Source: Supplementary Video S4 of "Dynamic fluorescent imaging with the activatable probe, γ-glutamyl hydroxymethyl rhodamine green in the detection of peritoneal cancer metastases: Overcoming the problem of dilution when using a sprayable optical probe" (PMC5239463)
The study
The authors spray the fluorescent probe gGlu-HMRG on tissue from nude mice carrying intraperitoneal implants of human SHIN3-DsRed ovarian cancer cells, and image green fluorescence over time at several probe concentrations. The probe becomes green fluorescent when cut by the enzyme GGT, which SHIN3 cells express highly. Tissue can also give green autofluorescence.

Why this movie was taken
It is one of a series of unprocessed (not background-subtracted) recordings, one per concentration (2.5 to 100 µM); this one is probably 20 µM (100 µM if Video S5). The small bowel, its mesentery and any tumour implants were removed together after euthanasia and laid on a non-fluorescent plate; 100 µl of probe was sprayed on. Single panel, green channel only (excitation 450–490 nm, emission 511–551 nm). The red DsRed signal marking tumour was imaged separately and is not shown. Images every 30 s from 0 to 30 min; no scale bar or printed clock.

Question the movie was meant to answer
Does green fluorescence change in any part of the specimen after spraying, and if so where and when?

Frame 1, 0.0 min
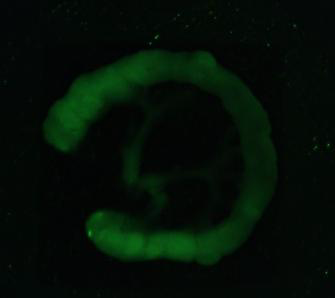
The specimen is a loop of mouse small bowel still attached to its mesentery, the thin membrane whose fatty strands carry vessels to the gut wall. In this model, SHIN3 ovarian cancer cells seed such peritoneal surfaces, and the mesentery is a common site for implants. GGT normally sits on the outer face of the cell membrane and removes the γ-glutamyl group from extracellular glutathione, helping cells recover its amino acids. Removing the same group from gGlu-HMRG leaves HMRG, which fluoresces and, in other work, enters cells and collects in lysosomes. Tumour cells rich in GGT should therefore brighten over minutes, while normal serosa should change less.

At time zero, the bowel already glows along its length, more strongly toward its two cut ends than in the middle of the loop, whereas the mesenteric strands are faint and the membrane between them nearly dark. This is probably mostly autofluorescence from the wall (flavins, collagen) and gut contents, since the probe has had little or no time to be cut. The tiny bright points at one cut end may be exposed mucosa or contents. No implant can be identified without DsRed, so later brightening must be judged against this uneven baseline.

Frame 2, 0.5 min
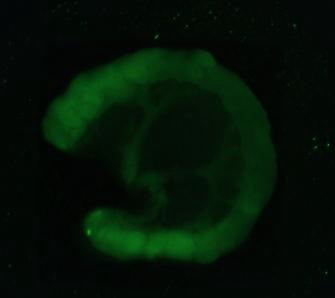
The probe solution has probably just reached the tissue and is lying as a thin film across the specimen. The nearly dark membrane between the vascular strands now carries a faint, even glow. It fills the inside of the loop but stops at a curved border between the mesenteric root and the two cut ends, while the plate outside stays dark. A film held by capillarity between gut and mesentery would produce that outline, and would also explain why the fine strands stand out less and the bowel has shifted slightly. The bowel wall gains about as much light as the membrane, on top of its unchanged uneven pattern, so the film probably covers both.

Such a uniform signal within 30 s fits weak fluorescence of uncut gGlu-HMRG or traces of free HMRG better than GGT activity in implants, which should be patchy. Across the companion recordings this step is smallest at 2.5 µM and largest at 100 µM, which favours the probe over scattered bowel light. Some early cleavage cannot be excluded. No new focal spot has emerged, so the time-zero frame was probably a pre-spray autofluorescence baseline.

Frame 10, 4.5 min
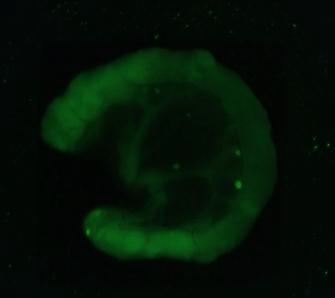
Small clusters of cells on the mesentery are probably cutting gGlu-HMRG and holding on to the HMRG, the first patchy response expected of GGT-rich SHIN3 implants. The strongest focus, where the mesentery meets the middle of the bowel loop, is first discernible at about 2 min. A smaller neighbour along the same border and one beside a vascular strand follow by 2.5–3 min, and by 4.5 min fainter foci show on the membrane and near the opposite stretch of bowel.

Each focus brightens steadily in place without an obvious spreading halo, which fits local cleavage and uptake better than drifting fluid or debris. The 1.5–2 min delay probably reflects product building up until it exceeds background; differences between foci may reflect implant size, GGT level or probe access. The bowel wall and the diffuse mesenteric glow show no comparable rise, supporting the view that these are mostly background. Without DsRed, GGT-positive host cells remain possible.

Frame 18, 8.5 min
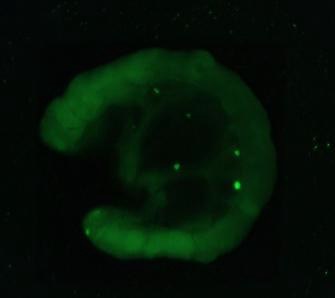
GGT at the mesenteric foci is still converting gGlu-HMRG, and product is accumulating faster than it is lost. All five earlier foci brighten in place. The strongest, at the mesenteric border, now clearly outshines the bowel wall, and the one beside the vascular strand has caught up with the smaller border focus. The focus near the opposite stretch of bowel sharpens into a short streak, while the one on the open membrane gains less. A very faint sixth spot, beside a strand nearer the mesenteric root, becomes discernible at about 7–8 min.

This continued rise suggests that the probe is not yet exhausted. GGT works outside the cell and needs no blood flow, so cleavage can continue in excised tissue. The foci stay compact, consistent with retention of HMRG, probably in lysosomes; the strongest looks larger probably through glare, since cells could not grow that fast. The bowel and strands stay level or dim slightly, perhaps from bleaching or a thinning film, so a general brightening cannot explain the foci.

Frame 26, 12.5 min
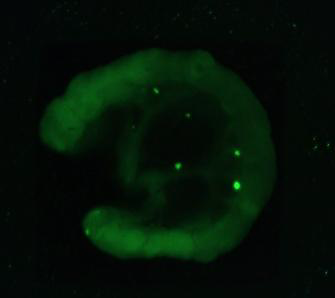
Cleavage of gGlu-HMRG continues at all the mesenteric foci whose signal can still be measured. The strand focus, the smaller border focus, the streak near the opposite bowel and the focus on the open membrane each gain roughly 40–55% in these four minutes, and the very faint spot near the root also strengthens. The weak foci look slow only because they started lower. A similar proportional gain at such different brightnesses suggests that they share one probe film and differ mainly in the number of GGT-rich cells or their enzyme level, although local film thickness could also matter. The strand focus now gives more total light than the smaller border focus, though their peaks are about equal.

The strongest focus stays brightest, but its signal is close to the top of the recorded range, so its brightness no longer tracks product reliably.

After about 10.5 min the strand focus creeps slightly toward the middle of the bowel loop, probably carried by mesentery settling as the film thins; the glow over the open membrane has fallen by more than half since just after spraying. The bowel wall still does not brighten, so the response remains confined to the foci.

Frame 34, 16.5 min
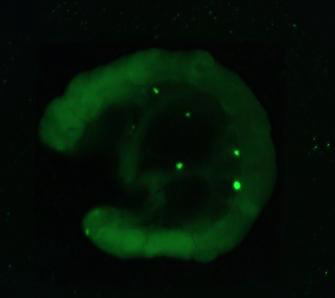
GGT at the foci is still releasing HMRG faster than it is lost, but more slowly than before. The strand and smaller border foci brighten by about a fifth over these four minutes, and the streak near the opposite bowel and the focus on the open membrane by about a third; the faint spot near the root also gains slightly. Falling probe supply as the film is used up or dries, or cleavage increasingly offset by HMRG loss and bleaching, could each explain the slowing. The strongest focus cannot help decide, because it has reached the top of the recorded range. No focus has visibly spread or faded, so production and uptake still outweigh any leakage.

The mesentery keeps shifting: the strand focus moves a little further toward the middle of the bowel while both border foci stay in place. This is therefore local deformation, probably from a drying or draining film, rather than drift of the whole specimen. The bowel wall still shows no focal response.

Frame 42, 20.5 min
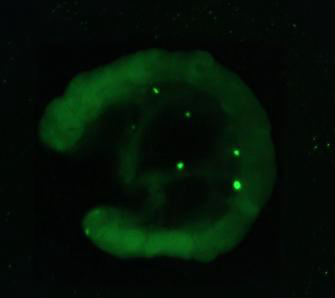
The foci no longer behave alike. The strand focus, the streak near the opposite bowel and the focus on the open membrane each still gain about 15%, so GGT there is probably still cutting gGlu-HMRG, although continued uptake of already released HMRG would look the same. The smaller border focus has slowed to a gain of about 6% and the faint spot near the root is almost level. A single film running out everywhere at once would not obviously produce this split; local supply, uptake or loss probably differs between sites. The strongest focus remains clipped.

No focus visibly fades or spreads and no new one appears. That shows supply at least matching loss, but not that the cells hold HMRG tightly: in other work SHIN3 cells lost more than half their signal within 10 min once this probe was removed (PMC5503628), and here it has not been rinsed off.

The strand focus creeps only a little further toward the middle of the bowel while the border foci stay still, so the mesentery has nearly settled. The wall in the middle of the loop is a few percent brighter, diffusely and without a spot, so this does not resemble an implant.

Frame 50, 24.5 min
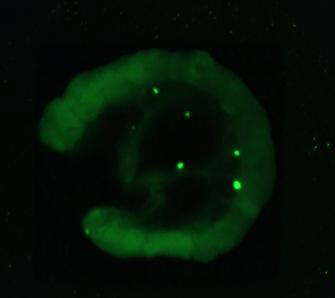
The foci have not reached a common steady state. The focus on the open membrane still gains about 14% and the streak near the opposite bowel about 10%, so product is still accumulating there. The strand focus adds about 6%, although it is nearing the top of the recorded range and its slowing may be partly instrumental. The smaller border focus and the faint spot near the root no longer brighten. At those two sites probe may have run short, or slow cleavage may be balanced by HMRG loss and bleaching.

The diffuse glow over the open membrane is now almost back to its level before spraying, which suggests that the film has thinned, drained or dried. The foci that still rise must therefore be fed by remaining thin fluid, by probe already within the tissue, or by uptake of released HMRG.

The strand focus has stopped creeping, so the mesentery has probably finished settling. The wall in the middle of the loop continues its slight, diffuse brightening, while the cut ends stay nearly level; no new focus appears.

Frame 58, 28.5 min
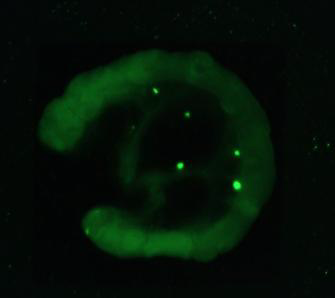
The change is now small but has not stopped: the streak near the opposite bowel and the focus on the open membrane each gain another 5–6%, and the strand focus about 4%, close to the ceiling of the recording. GGT cleavage or uptake of released HMRG is therefore probably still outpacing loss there. The smaller border focus and the faint spot near the root hold level, and the clipped strongest focus cannot be read. The membrane around the foci is nearly dark, which argues against substantial leakage, although product diluted in a thin film could escape detection. A level signal at some foci still cannot separate exhausted probe from slow cleavage balanced by loss; a second spray would help test this.

The wall in the middle of the loop is about a tenth brighter than at 12.5 min, evenly and without spots. Slow conversion of probe in the wall, product concentrating as fluid dries, or the wall contracting could each do this. In other work GGT marks the brush border of small-intestinal epithelium (PMC2361831), but that surface faces the lumen, so probe on the serosa probably reaches little of it. The contrast may thus reflect probe access as well as enzyme level. The foci behave as GGT-rich SHIN3 implants should, but only DsRed could confirm their identity.

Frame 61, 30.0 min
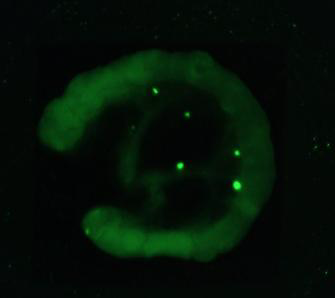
The system changes little in the last 90 s: the streak near the opposite bowel brightens slightly more, while the other mesenteric foci keep their signal to within a few percent and all stay in place. Product is still held, or replaced as fast as it is lost, at the end of the recording.

Over the whole half hour, the focal rise was confined to the mesentery. It began at about 2 min, was fastest in most foci until roughly 12 min, and then slowed, but it did not end everywhere. The smaller border focus and the faint spot near the root levelled off at about 20–22 min, whereas the streak and the focus on the open membrane kept gaining into the last few minutes, as did the strand focus until it neared the recording's ceiling. That course fits GGT acting quickly on fresh gGlu-HMRG, then meeting a shrinking but not fully exhausted supply. The membrane that carried a faint, even glow just after spraying is now nearly dark, which suggests that the film has thinned or dried. The strongest focus was clipped after about 13 min, so its plateau says least.

The bowel wall keeps its initial uneven glow, probably autofluorescence, with a slight diffuse gain of about a tenth in the middle of the loop since 12.5 min. Brightness alone would not separate it from a weak implant, whereas a compact, severalfold rise does.

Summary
GGT on the outer face of the cell membrane cuts gGlu-HMRG, and the fluorescent HMRG enters cells and accumulates in lysosomes (PMC6267600), so GGT-rich cells should brighten where they sit. At 0 min the bowel wall already glowed unevenly, probably from autofluorescence. By 0.5 min a faint, even glow lay over mesentery and wall, probably the probe film. The first focus emerged at about 2 min at the mesenteric border, and five were visible by 4.5 min. A very faint sixth appeared at about 7–8 min near the root.

Most foci rose fastest until about 12 min and then slowed. The smaller border focus and the spot near the root levelled off at about 20–22 min, but the streak near the opposite bowel and the foci beside the strand and on open membrane were still gaining slightly after 24.5 min. The film glow faded almost to its starting level by then. All foci stayed compact, consistent with local cleavage and uptake. The slowing probably reflects shrinking probe supply, but cleavage offset by loss would look similar. The mesentery shifted slightly, probably as the film drained or dried.

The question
Yes. Fluorescence increased in six small mesenteric foci: two at the border with the middle of the bowel loop, one beside a vascular strand, one on open membrane, one near the opposite bowel and one near the root. The 0, 4.5 and 16.5 min frames show the rise; comparing 24.5 with 30 min shows that some foci were level and others still rising. The bowel wall showed no focus; its middle stretch brightened diffusely by about a tenth after 12.5 min, and the diffuse mesenteric glow faded.

The movie answers where and when clearly, but only partly shows why. Without DsRed, the foci are probable, not proven, SHIN3 implants, and without a GGT inhibitor cleavage by GGT is inferred. The strongest focus was clipped after about 13 min and the strand focus came close to clipping late, limiting their kinetics.

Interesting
1. The foci had different time courses: the strand focus was dimmer than the smaller border focus at 4.5 min, gave more total light by 12.5 min, and kept rising after that neighbour levelled off. Implants may differ in cell number, GGT level, probe access or loss of product. The crossing is clear, its cause uncertain. Unclipped recordings, compared with DsRed area and GGT staining of each focus, would help separate these.

2. Several foci lie at the mesenteric border or beside vascular strands. In other work tumour cells seed the immune-rich milky spots of the omentum, but these are rare in mouse mesentery (PMC2033642) or absent (PMC7508838), so they are a poor explanation here. Fat, vessels or mechanical trapping remain guesses. With six foci in one specimen, even the pattern is weak. Mapping DsRed foci against vessels, fat and immune cells in many mice would test it.

3. The foci did not fade visibly or spread a halo during 30 min after spraying. This need not mean firm trapping: SHIN3 cells in culture lost more than half their signal within 10 min after this probe was removed (PMC5503628), and here it was left on. Continued supply may be replacing lost HMRG. Rinsing off the probe, with or without neutralising lysosomes, and imaging at cellular resolution would distinguish trapping from continued supply.

